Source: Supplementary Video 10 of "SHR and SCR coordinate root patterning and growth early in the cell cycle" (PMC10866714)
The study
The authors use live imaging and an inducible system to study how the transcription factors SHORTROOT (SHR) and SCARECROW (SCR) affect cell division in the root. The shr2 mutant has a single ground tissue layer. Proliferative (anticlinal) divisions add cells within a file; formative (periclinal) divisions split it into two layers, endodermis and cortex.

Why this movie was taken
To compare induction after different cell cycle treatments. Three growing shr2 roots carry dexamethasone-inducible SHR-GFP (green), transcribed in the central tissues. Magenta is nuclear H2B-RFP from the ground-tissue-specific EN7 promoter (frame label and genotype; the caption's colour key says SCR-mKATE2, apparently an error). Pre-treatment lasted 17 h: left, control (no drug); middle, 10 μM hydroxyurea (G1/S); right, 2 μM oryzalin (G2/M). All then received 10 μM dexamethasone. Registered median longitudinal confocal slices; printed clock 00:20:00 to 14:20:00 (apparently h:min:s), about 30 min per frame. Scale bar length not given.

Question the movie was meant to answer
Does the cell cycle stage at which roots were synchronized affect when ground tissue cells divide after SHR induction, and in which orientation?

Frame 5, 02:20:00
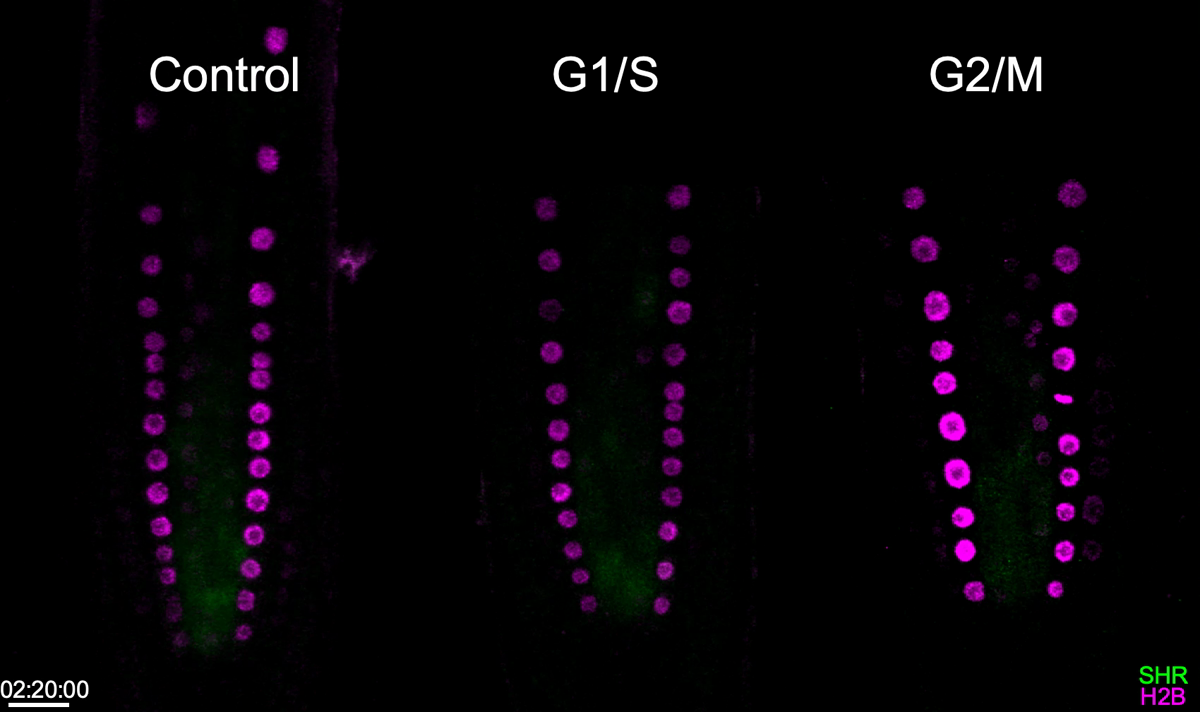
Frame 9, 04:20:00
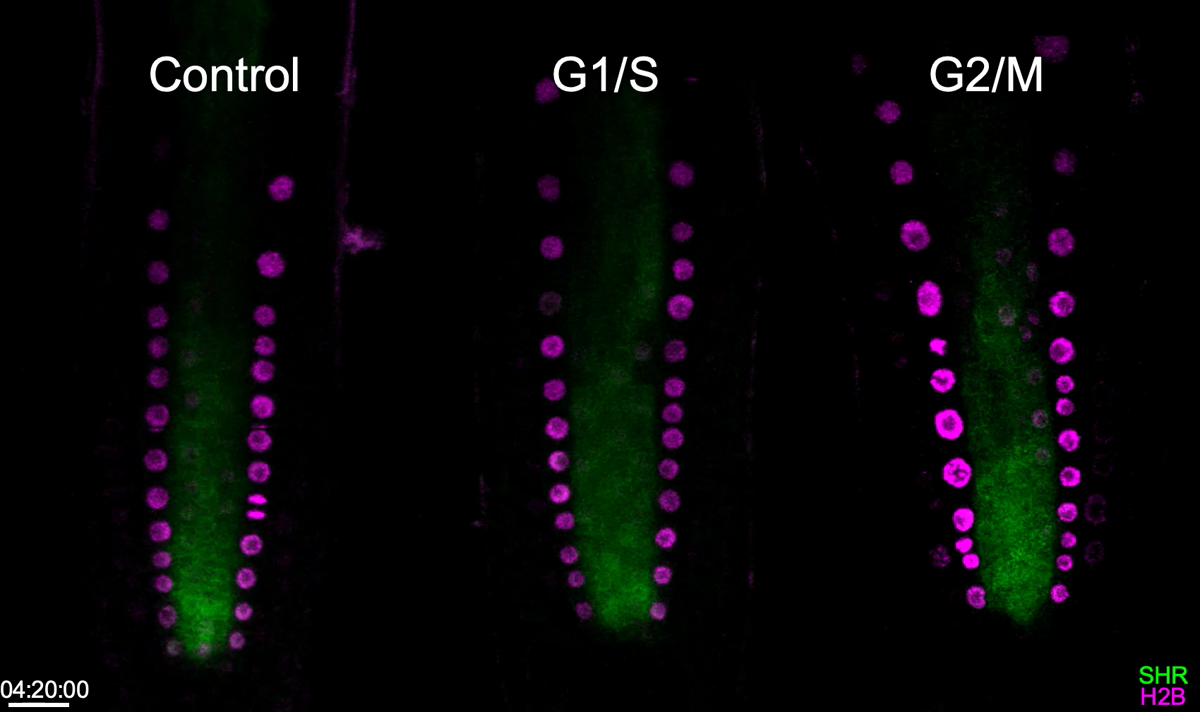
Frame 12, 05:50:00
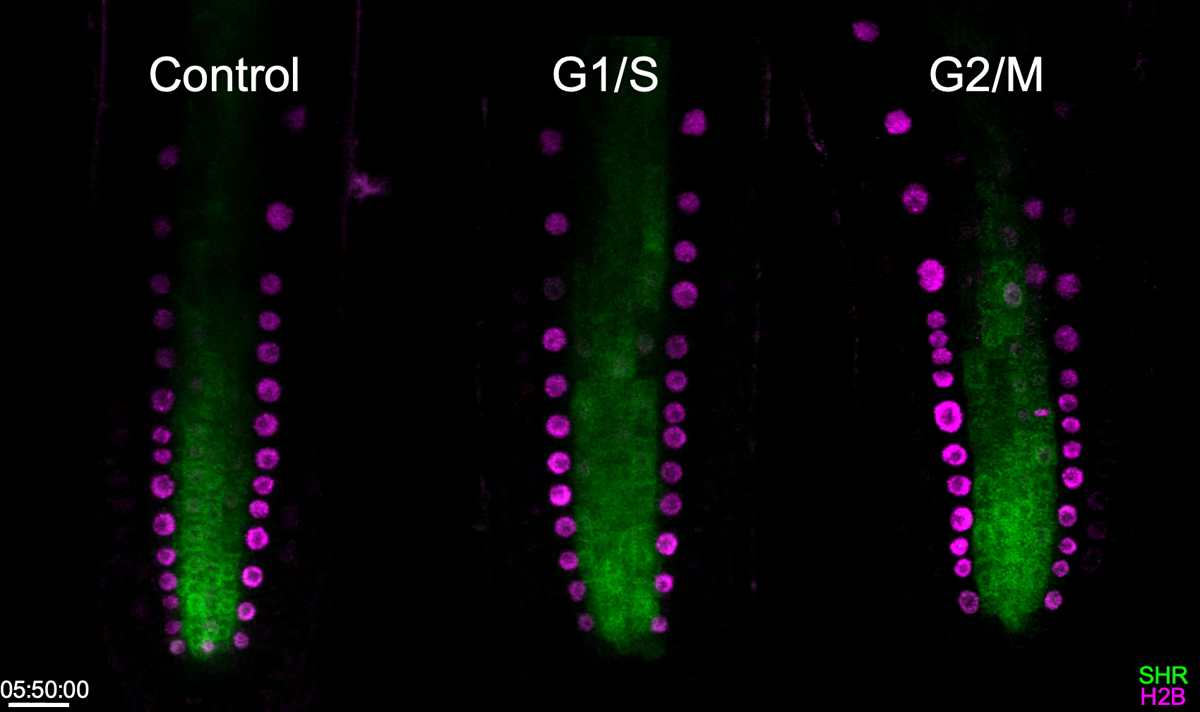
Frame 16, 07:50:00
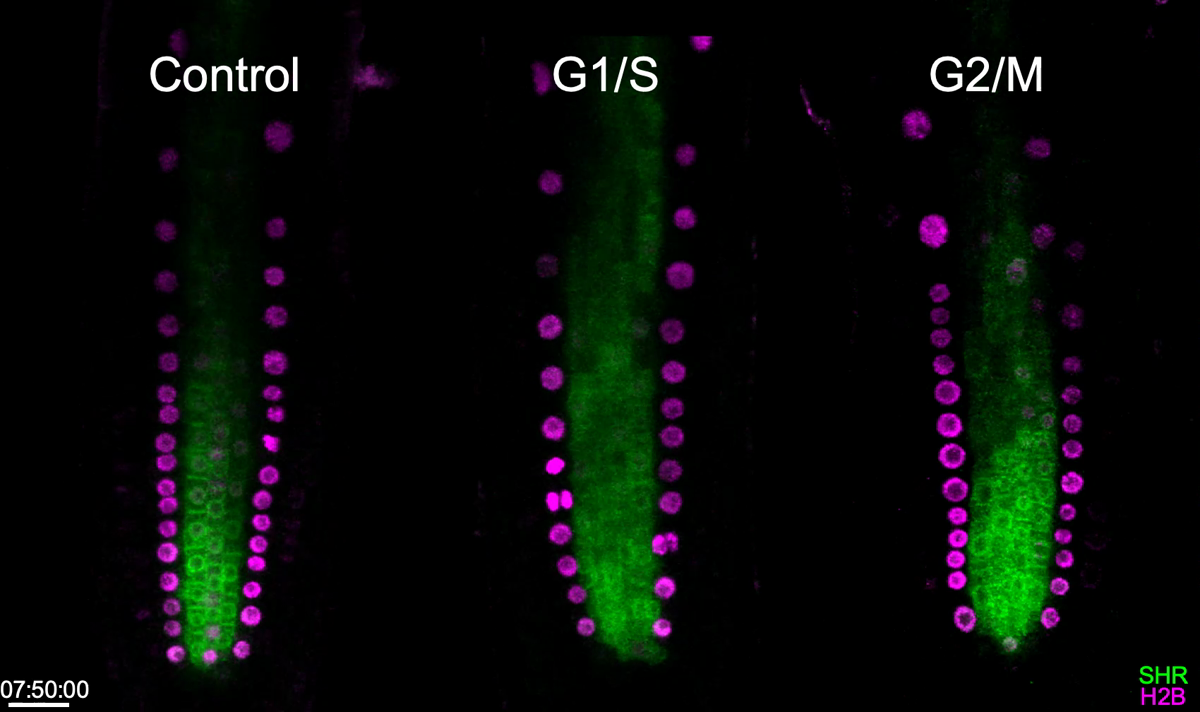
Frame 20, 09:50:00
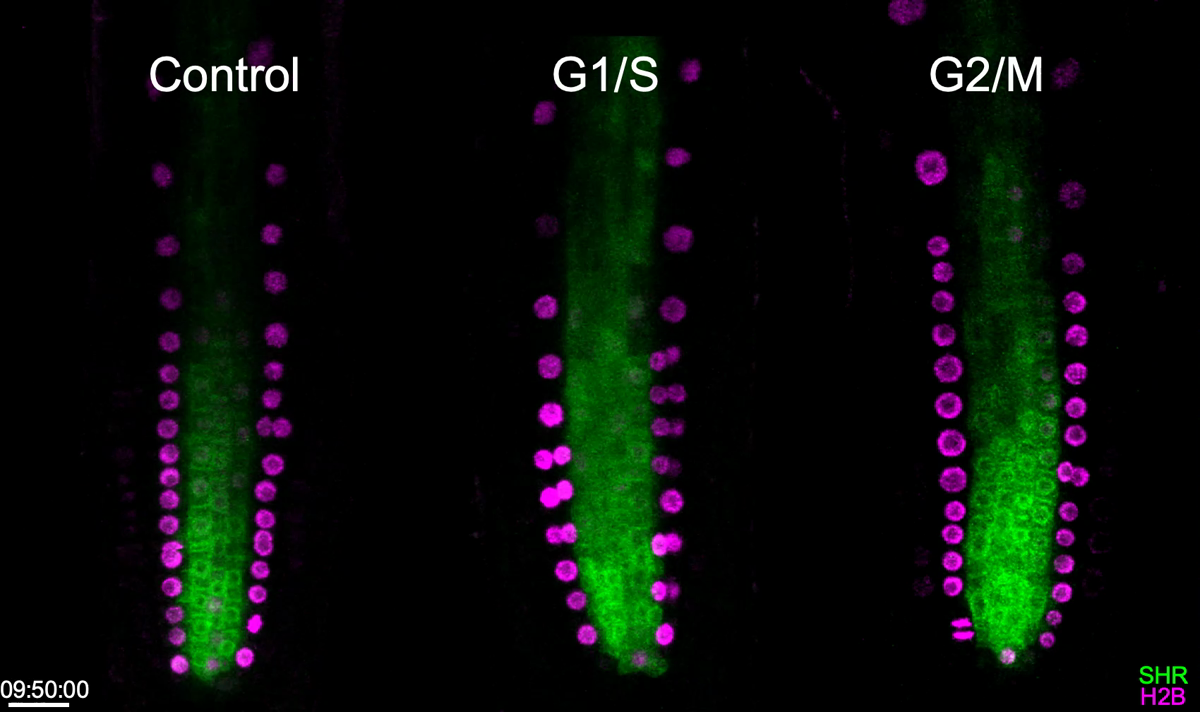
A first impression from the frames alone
Oryzalin root builds the strongest stele SHR but loads its ground tissue late, so the drug may have slowed SHR movement itself. Seen: by 04:20 to 04:50 stele SHR-GFP near the tip of the oryzalin root is at least as bright as in the other roots, and it is the brightest later. Yet nuclear SHR-GFP in its ground tissue only emerges at about 03:50 to 04:20, against about 02:20 in the hydroxyurea root, whose stele was still faint. Known: earlier work reported that SHR needs intact microtubules to move between cells, and oryzalin depolymerises microtubules. Inference: residual oryzalin may have retained SHR in the stele. Part of the timing contrast would then reflect delayed delivery rather than cell cycle stage. Against it, working spindles from 02:20 show at least partial microtubule recovery, and stele SHR also appeared later in this root.

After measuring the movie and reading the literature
Oryzalin root's outer nuclei fill late with SHR
In the single oryzalin-treated root shown, the mobile protein SHR looks late and weak in the nuclei next to the central tissue that makes it, but an untreated root shows a partly similar lag and display settings differ, so the drug cannot be blamed.

The decisive tests could not be run: there is one oryzalin root, no raw stacks, no microtubule reporter and no SHR induction inside the ground tissue. What follows concerns displayed brightness in one root per treatment.

SHR is made in the central tissue and must move outward into ground tissue nuclei to change how those cells divide. The reader proposed that oryzalin slowed that movement.

The stele comparison was overstated. Mid-stele SHR in the oryzalin root nearly overlaps hydroxyurea in frames 6-9, stays below control then, and is clearly brightest only from about frame 15. At 02:20 the hydroxyurea stele was not fainter.

The nuclear shortfall is in the pixels. Beside stele of 45-75 units in frames 4-9, nuclei show 19 units in control (13 nucleus-frames), 13 in hydroxyurea (22) and 2.5 in oryzalin (16). With the lowest thresholds, 3 of 4 oryzalin file-zones lag longer than all 8 zones of the other roots. The two upper zones remain extreme at every threshold; the two tip zones overlap the others at one setting, and the right tip file catches up. The shortfall exists by frames 6-8, when the nuclear count had risen only from 21 to 23. Nuclear size does not predict it in the other roots.

Two things block a drug interpretation. The one clean file of untreated Video 3 has nearly the same matched values (2.2 at stele 45-75) and lags 43-78 minutes. It resembles the oryzalin tip, not its upper zones; gain and marker line differ; and Video 3's other, unreliable file disagrees. Second, the oryzalin panel is clipped harder at black; restoring 10-20 units would close most of the gap, although the stele onset suggests about 4-5. Repeated frames also make the late oryzalin data a single timepoint.

The figures showing this experiment, Fig. 3 and Extended Data Figs 6 and 7, plot divisions or show images, not nuclear and stele SHR. In the review file the authors attribute variable nuclear rise rates to local stele level; matching on displayed stele did not remove the gap here. That SHR movement needs intact microtubules is already stated in a review I opened; the primary paper was not read.

Seen: a displayed delay, strongest in the upper zones of one root. Untested: its cause. If it held in the raw data of all three oryzalin roots, 'exposed late in the cycle' and 'not yet exposed' would need separating; about eight more nuclei were detected by frame 10 than at frame 1 while upper-zone nuclei showed at most about 3 units of SHR.

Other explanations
Main-cause probabilities, summing to 100% with the 60% above.

1. Residual oryzalin slows microtubule-assisted SHR movement (about 20%). For: reviews state SHR movement needs intact microtubules; deficit in both files and strongest in the upper zones; present at frames 6-8, when the detected nuclear count had hardly risen (21 at frame 1, 23 at frame 8, 29 at frame 10). Against: one root; at least partial spindle function from 02:20; Video 3's right file; the right tip file catches up; unknown offset.

2. Late-cycle or large nuclei import or dilute SHR differently (about 7%). Against: with distance from tip held constant, nuclear size correlates positively with nuclear/stele ratio in control and hydroxyurea (partial +0.40, +0.50; oryzalin +0.12). The raw correlations are near zero (-0.14, 0.00, +0.05), and size is only a proxy for stage, so import is not excluded.

3. SHR lost or diluted by early proliferative divisions (about 5%). Could contribute after frame 9; the early deficit precedes the burst. Cells were not tracked individually.

4. Clock or montage shift (about 3%). Oryzalin frame 1 is a repeat, and by eye Extended Data Fig. 6b labels differ from the movie clock by about -20 min for oryzalin and +10 for control. This would not change a within-root lag.

5. Focus or sectioning differences, or something else (about 5%). The oryzalin stele edge is sharper, which thinner effective sectioning would also give.

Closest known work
Nearest opened: PMC5371771 (passages), a review stating that intact microtubules and endosomal SHR/SIEL localisation are required for SHR movement through plasmodesmata, citing Wu & Gallagher 2013 and 2014. Same: SHR, microtubules, cell-to-cell movement. Left as new: only the possibility that this confounds an oryzalin synchronisation followed by SHR induction, seen in one displayed root. PMC5874612 (passages): review, SIEL-dependent SHR movement seems assisted by microtubules and endosomes. PMC10866714 (passages): source paper, same movie, interpreted by cell cycle stage. Wu & Gallagher 2013 itself was not found by the searches and not read. PMC3223184 surfaced and was not opened.

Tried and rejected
A first control analysis was contaminated by clock text and was redone. One script failed on output. Slopes were not decisive: once started, the oryzalin right tip file rises about as steeply as the others (my reading of), which goes against lasting retention there. Stele-edge profiles: the sharper foot in oryzalin fits clipping, less ground tissue SHR or sectioning equally. Video 3's left file was discarded as unreliable although its values oppose my comparison. Videos 2 and 8 were not measured because nuclei are small or blurred and green is faint or overlaid. My first report gave overlapping probabilities, only one threshold pair, and said 'many' cells divided before visible SHR; none of these was justified and all are corrected.

